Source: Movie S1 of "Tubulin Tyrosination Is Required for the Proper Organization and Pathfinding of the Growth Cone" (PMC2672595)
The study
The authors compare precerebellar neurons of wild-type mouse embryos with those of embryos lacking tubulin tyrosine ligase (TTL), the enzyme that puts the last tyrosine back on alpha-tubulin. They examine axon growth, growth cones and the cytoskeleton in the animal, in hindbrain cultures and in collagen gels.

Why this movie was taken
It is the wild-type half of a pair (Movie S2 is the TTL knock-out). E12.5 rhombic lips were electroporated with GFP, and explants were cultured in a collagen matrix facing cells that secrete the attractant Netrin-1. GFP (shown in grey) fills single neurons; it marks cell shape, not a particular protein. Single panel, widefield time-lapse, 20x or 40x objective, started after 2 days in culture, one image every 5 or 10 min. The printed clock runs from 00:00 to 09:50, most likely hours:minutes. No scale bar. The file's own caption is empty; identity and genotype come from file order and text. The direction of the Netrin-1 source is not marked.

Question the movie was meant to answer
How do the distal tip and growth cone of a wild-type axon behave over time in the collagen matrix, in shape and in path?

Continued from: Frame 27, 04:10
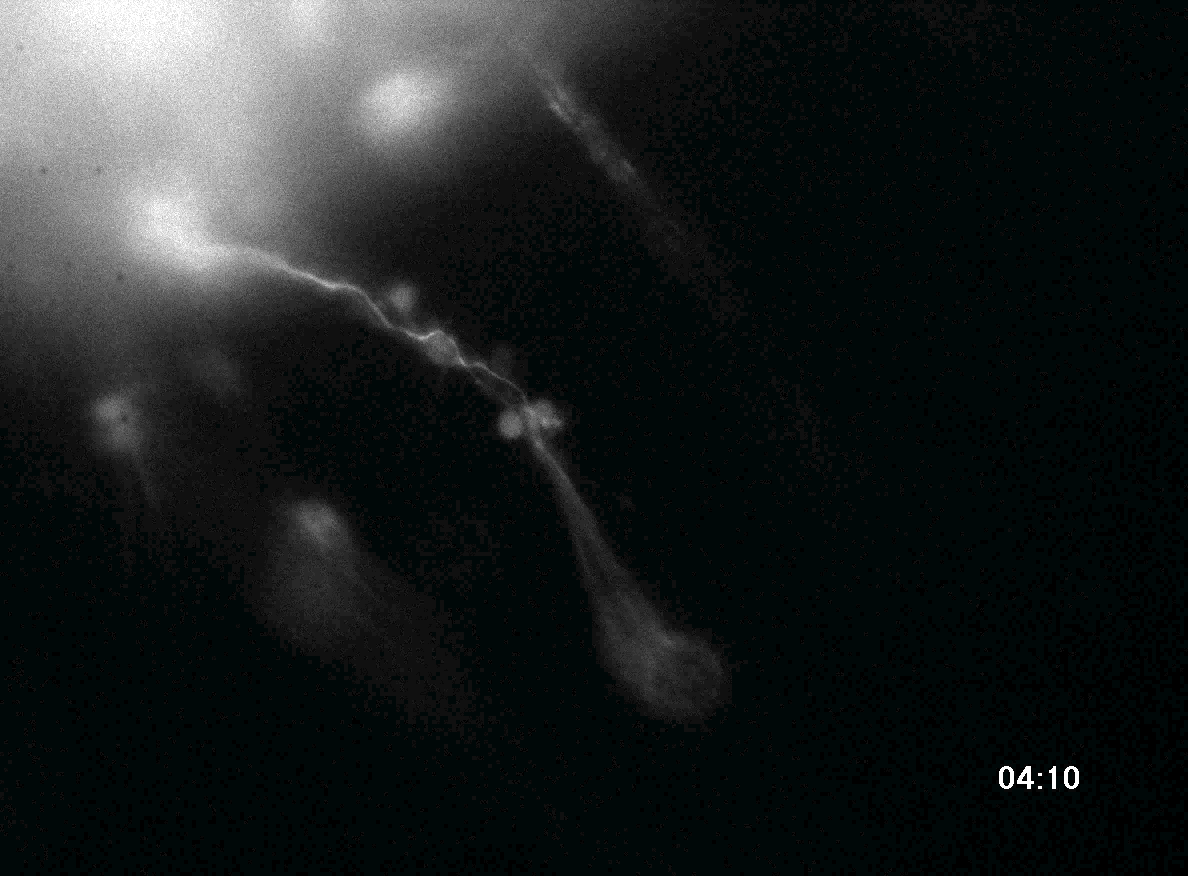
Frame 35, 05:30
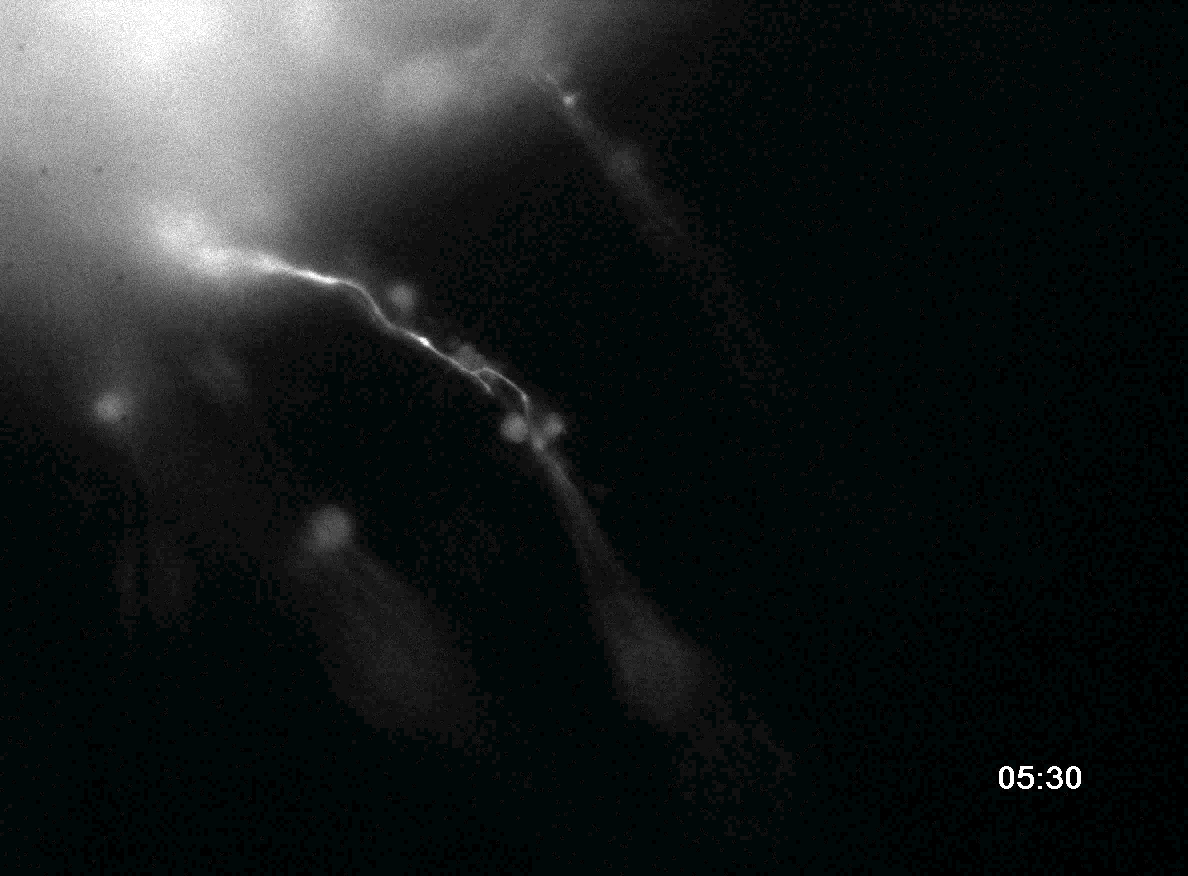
The axon leaves its stall: a faint leading end pushes ahead from about 04:40 and is clearly farther out by 05:20, while the brighter swelling stays behind and narrows. This could be one cone advancing off a varicosity or two cones separating; the defocused ending cannot settle which.

Near the explant, the shaft becomes active. A thickening brightens from 04:20, briefly bears a side spike at 04:40 and lengthens; by 05:20 another bright spot appears farther out. At 05:30 a fine strand ends in a small fork beside the bend. This suggests a follower axon or collateral probing off the shared track, although its origin is unresolved. The nearby shaft loses its kink.

The two bodies at the bend round up and stay put, making them unlikely active growth cones; they may be varicosities or shed fragments. Below, one neighbouring body separates in two: one part travels outward, blurring, while the other remains as a ball.

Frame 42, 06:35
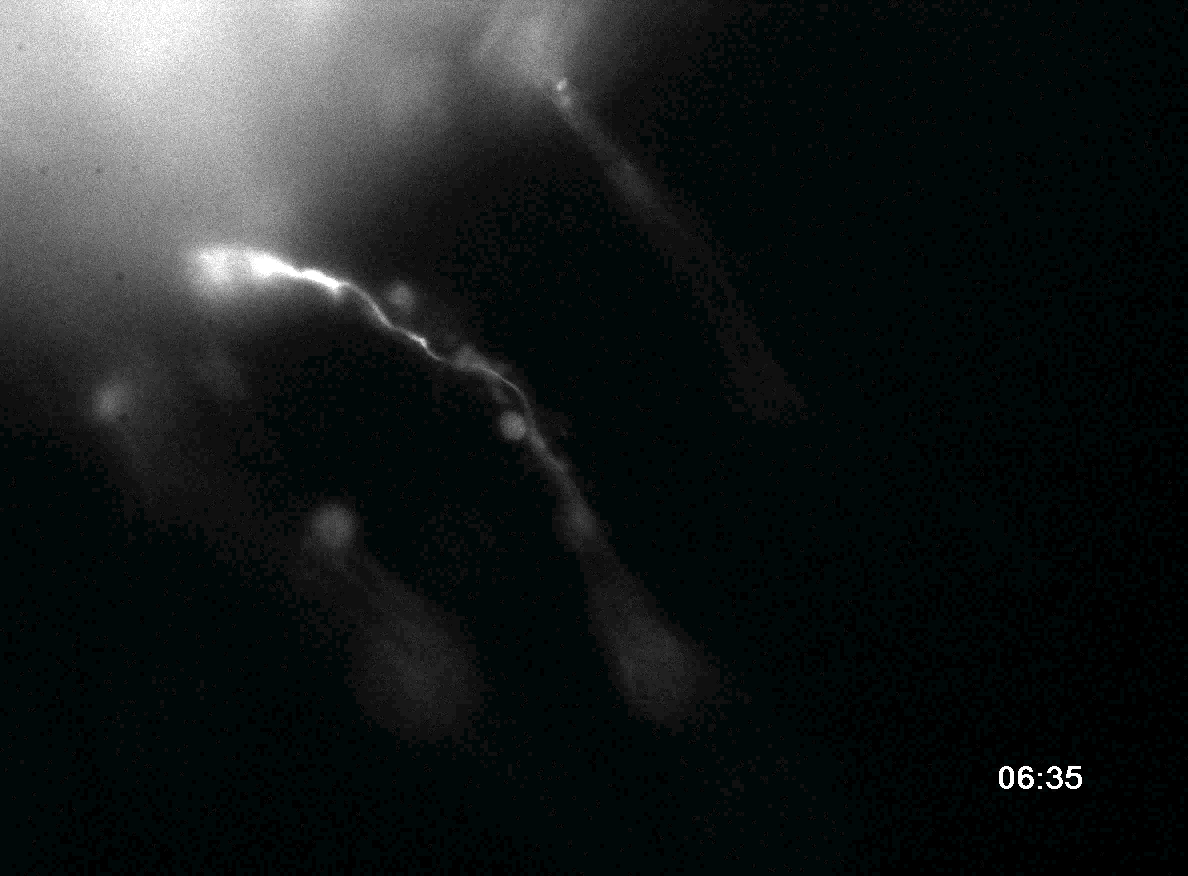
Activity shifts from the tip to the axon's base. The presumed soma gathers into a compact body by 05:40 and holds there; from about 06:15 bright GFP fills the proximal shaft ahead of it. In migrating cortical neurons, such a dilation of the leading process precedes nuclear movement [PMC5532600], so a new translocation step may be starting, though the rear has hardly moved.

At the bend, one of the two rounded bodies leaves by 05:50, and a swelling appears farther out along the axon, then stops there from 06:10. If they are the same, I was wrong to call both inactive; it could be a follower cone or transported material. The forked side strand is gone by 06:10, so that follower or collateral probably withdrew or rejoined the shaft.

The main ending gains nothing while the faint leading end fades, through retraction or defocus. The neighbouring process extends until about 06:10, then slips back slightly. A blurred body stretches out and reaches its base by 06:10; it can be followed back to the cell I first took for this axon's soma, so that cell is probably the neighbour's own soma, moving up behind its leading process.

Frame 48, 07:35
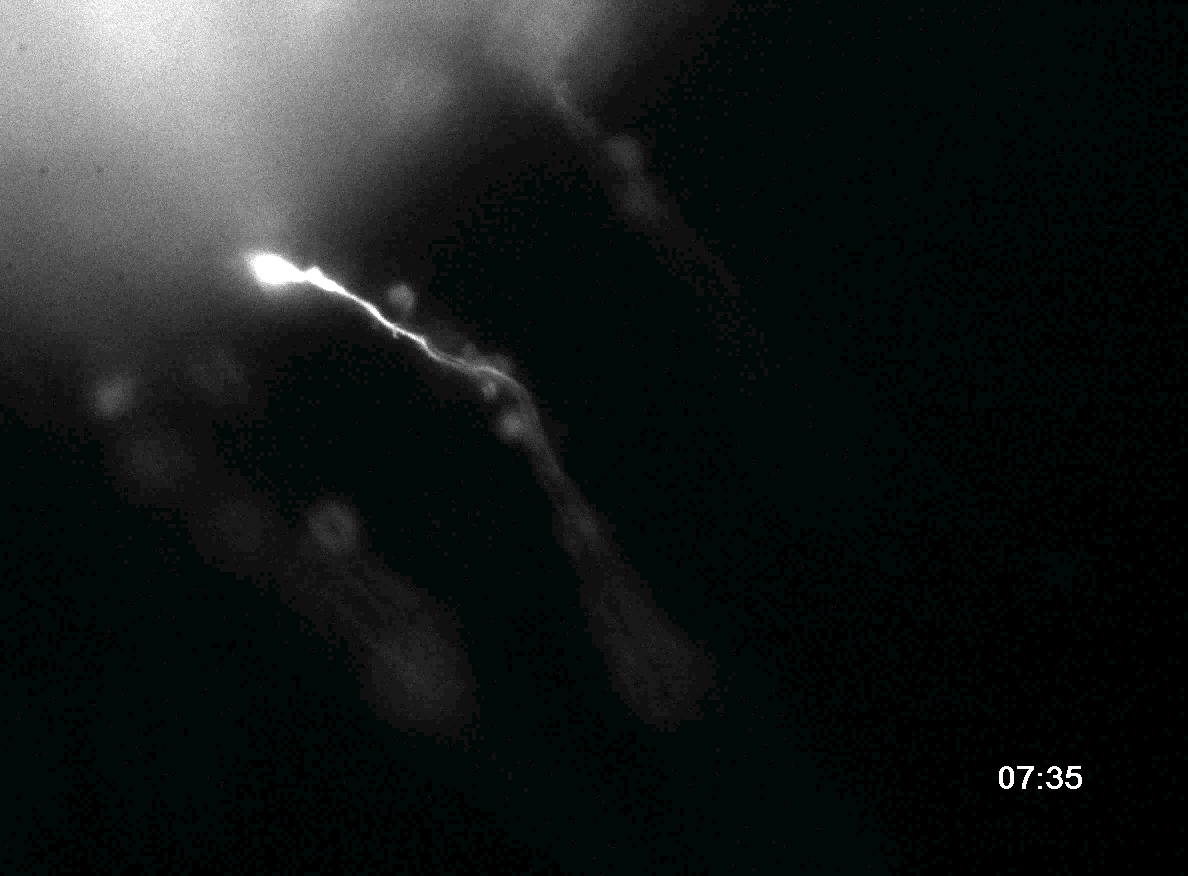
The neuron now appears to complete a saltatory step of soma translocation. From 06:45 to 07:15 its rear rounded body, probably containing the nucleus, stays almost still behind the GFP-filled dilation; it then dims and draws in, and by 07:35 only one compact bright body remains at the front. This supports the translocation I suspected at 06:35. In other migrating neurons, dynein on microtubules pulls the nucleus forward, and in interneurons actomyosin also squeezes the rear, though not in all neuron types [PMC7490296]; GFP shows neither. A second cell leaving focus is less likely.

The proximal shaft straightens as the rear closes up, perhaps from changing tension. The visible distal ending gains nothing. Yet by 07:35 a broad, very faint GFP trail lies ahead of it, reaching the edge of the field on the same course; none was detectable there in the first two hours. The process, or another overlapping it, has therefore probably grown on out of focus, so a paused tip cannot be assumed. A small body separates from the shaft near the bend, its identity unclear.

On the upper neighbouring process, two swellings emerge near the base, while the far end withdraws or fades. Below, a blurred body travels outward and becomes two-lobed, perhaps another neuron following the same route.

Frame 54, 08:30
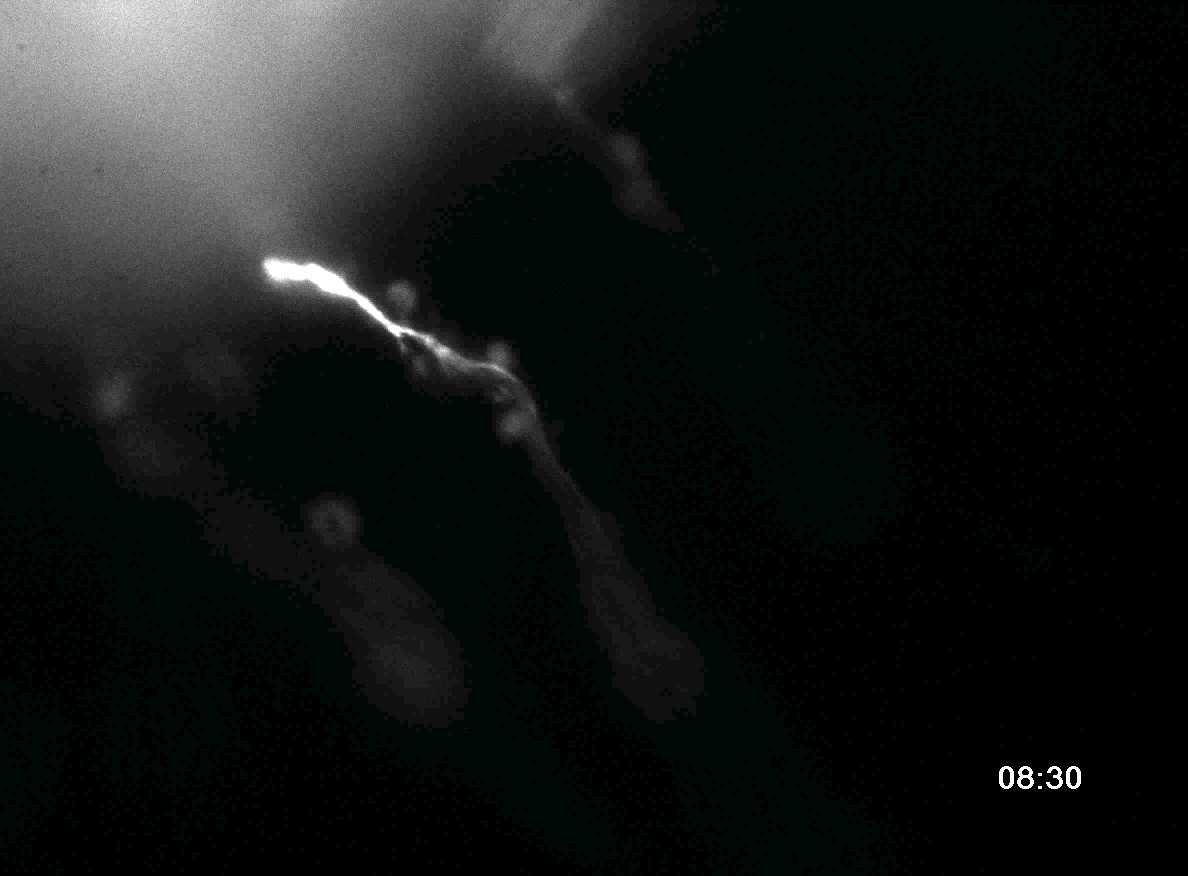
The neuron begins another translocation cycle soon after the last, as expected of saltatory soma movement. By 07:45 GFP-filled cytoplasm swells the leading process just ahead of the soma, and by 08:05–08:15 a narrow neck separates this dilation from the rear body. The rear then shrinks and its edge creeps forward, while the neck widens, leaving one elongated body by 08:30. Soma contents are probably passing into the dilation, though GFP cannot locate the nucleus and the step looks unfinished.

Farther out, the shaft sprouts. A small spur lengthens by 07:55, a short fork appears at 08:05, and by 08:30 several fine projections and a thickening lie between it and the bend. These may be filopodia and a nascent collateral, or a follower's growth cone; their origin remains unresolved.

The visible distal ending gains nothing, but the faint trail ahead of it persists to the edge of the field, so the swelling is probably not the end of the process. The upper neighbour's sharp far part fades likewise, while a faint trail remains along its course farther out; it has probably left focus rather than withdrawn. The lower two-lobed body stops advancing.

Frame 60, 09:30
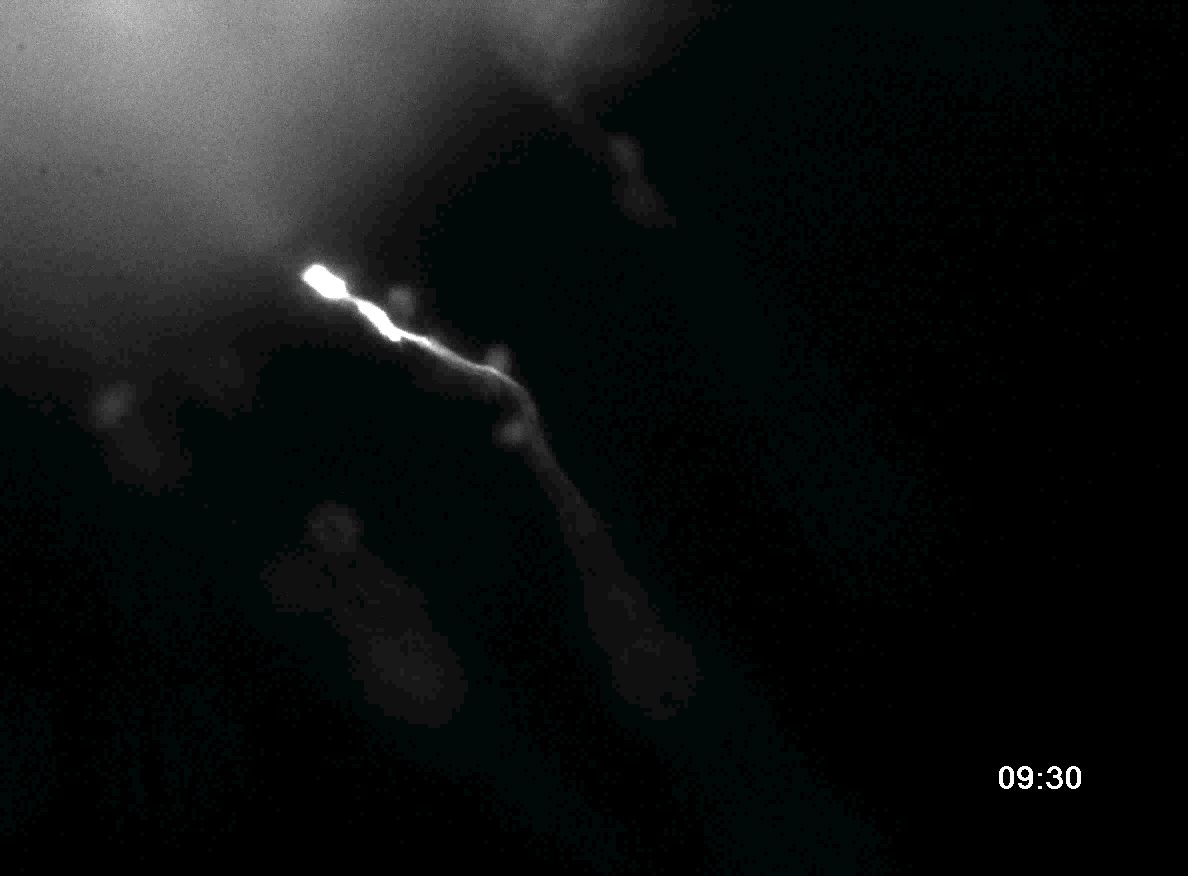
The neuron completes this soma step and starts another. By 08:45 the rear of the elongated body has narrowed to a taper and drawn into the dilation ahead, and by 09:00 a compact, rounded body remains, as expected if actomyosin contraction clears the rear. The soma then creeps only slightly, while GFP-filled cytoplasm collects in a new swelling ahead of it, separated by a narrow neck that is clear by 09:20–09:30. This repeated order, dilation first and rear advance second, strengthens the saltatory-translocation reading.

The shaft's fine projections mostly disappear by 09:00, and only a brief spur shows at 09:10. My suggested nascent collateral was therefore not stabilised; filopodia or a passing follower fit better. The visible distal ending gains nothing, while the faint trail still runs on beyond it. The soma thus closes on that ending, but whether the leading process as a whole shortens cannot be judged.

Below, the faint link between two neighbouring bodies is lost between 08:50 and 09:00, leaving blunt ends; a trailing process probably detached or retracted.

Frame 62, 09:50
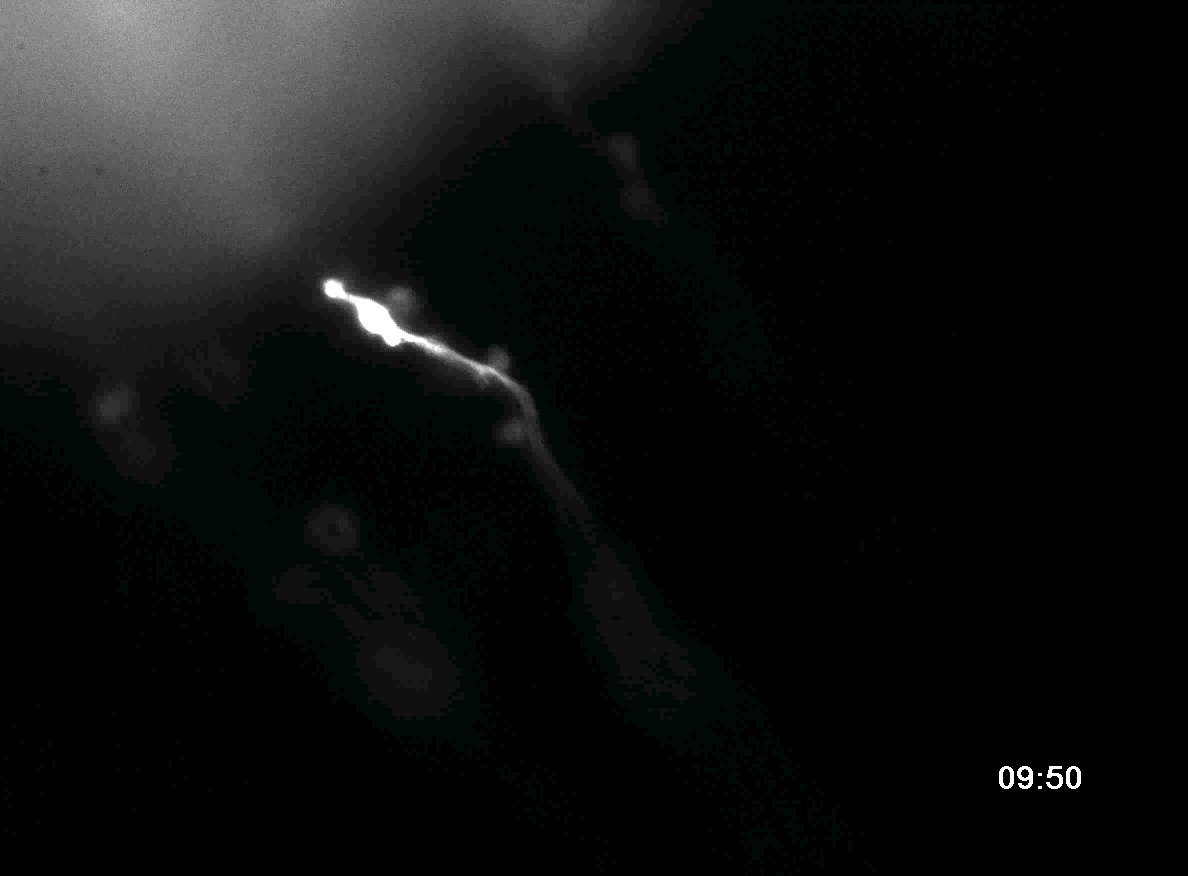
The neuron carries out the fast phase of its latest translocation step. Until 09:40 the rear body only rounds up and creeps forward behind the narrow neck. By 09:50 it has shrunk to a small ball on a thin stalk, while the dilation ahead has become the largest part of the cell. Bulk soma contents, probably including the nucleus, therefore passed through the neck within about ten minutes, as expected if dynein pulls along microtubules and actomyosin squeezes from behind; GFP shows neither. The remaining ball is probably trailing cytoplasm not yet drawn in, so the step is incomplete.

A tiny spur appears just before the bend, too brief to call a branch. The visible distal ending gains nothing and dims further, partly with the whole field, so this need not be retraction; a faint trail still lies beyond it. Over the movie, this wild-type neuron advances its soma in separated jumps, first while its tip is growing and later while the visible ending is stationary. Whether the true tip also stopped is unknown, because it is too blurred to follow or to judge its growth cone's fine shape.

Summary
Precerebellar neurons leave the explant by extending a leading process whose growth cone explores the collagen, and the soma moves along behind it. Here a wild-type process bent early (by about 00:39) and then grew outward in bouts, with pauses near 01:00 and 02:10, and its main visible ending stalled from about 03:30–04:10. A faint leading end pushed ahead between 04:40 and 05:20, then blurred and faded by 06:35. From about 07:35 a broad, faint trail ran beyond the ending to the edge of the field, so the process probably continued out of focus. Swellings and transient spurs meanwhile appeared along the shaft, either follower growth cones or varicosities and filopodia of one neuron.

The probable soma lay deeper in the explant, linked to the shaft's base by a blurred process. It jumped forward at 02:10–02:40, while the tip was also growing, and reached the axon's base by 05:40. From about 06:15 GFP-filled cytoplasm swelled ahead of it, and the rear body then drew in by 07:35. The sequence repeated by 09:00, and another step was nearly complete at 09:50. This order fits saltatory translocation, in which, in other neurons, microtubule motors and actomyosin move the nucleus [PMC7490296]; GFP shows neither. A second cell, first mistaken for this axon's soma, moved to the base of the upper neighbouring process by about 06:10.

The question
The movie answers partly. Path is the clearer part: after one bend, the tip kept a nearly constant course, roughly parallel to neighbouring processes, as 00:00, 02:10 and 04:10 show, and advanced in bouts. The visible ending then stayed put (05:30 to 09:50), but the late faint trail on the same course means the true tip cannot be said to have stopped. Shape is only partly answered. Until 01:34 the distal axon changed between an elongated tip, a spiky segment and a compact swelling, so its form was dynamic, but from 02:10 defocus hides filopodia and true cone size. Overlapping axons may also contribute. Attraction to Netrin-1 cannot be judged because its source is unmarked, and the effect of TTL requires Movie S2 and more cells.

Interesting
1. The soma moves in jumps separated by pauses, and the last three show dilation first and rear advance second. One early jump coincides with tip growth and the later ones with a stationary visible ending, so whether soma and tip are coupled is open. I am fairly confident of the steps, less so of nuclear passage. A nuclear and centrosome label, with dynein or myosin II inhibition and focus kept on the tip, would test this.

2. The spiky segment at 01:00 becomes a compact swelling that reaches the tip by 02:10. It could be a growth-cone-like wave or a second cone using the axon as a track; I cannot decide. Another wild-type movie of the study (S3) shows one cone changing between spiky and compact forms and pulling back before advancing, so some of this may be normal remodelling. Sparse two-colour labelling with LifeAct, imaged confocally, would separate them.

3. The visible ending stalls, and the upper neighbour's far part fades, while faint trails persist along both courses. Growth out of the focal plane is the likeliest explanation, with moderate confidence; phototoxicity or a weakening gradient could also slow growth. Three-dimensional imaging would show whether the tips stop, and lower light doses or fresh Netrin-1 sources would test the other causes.

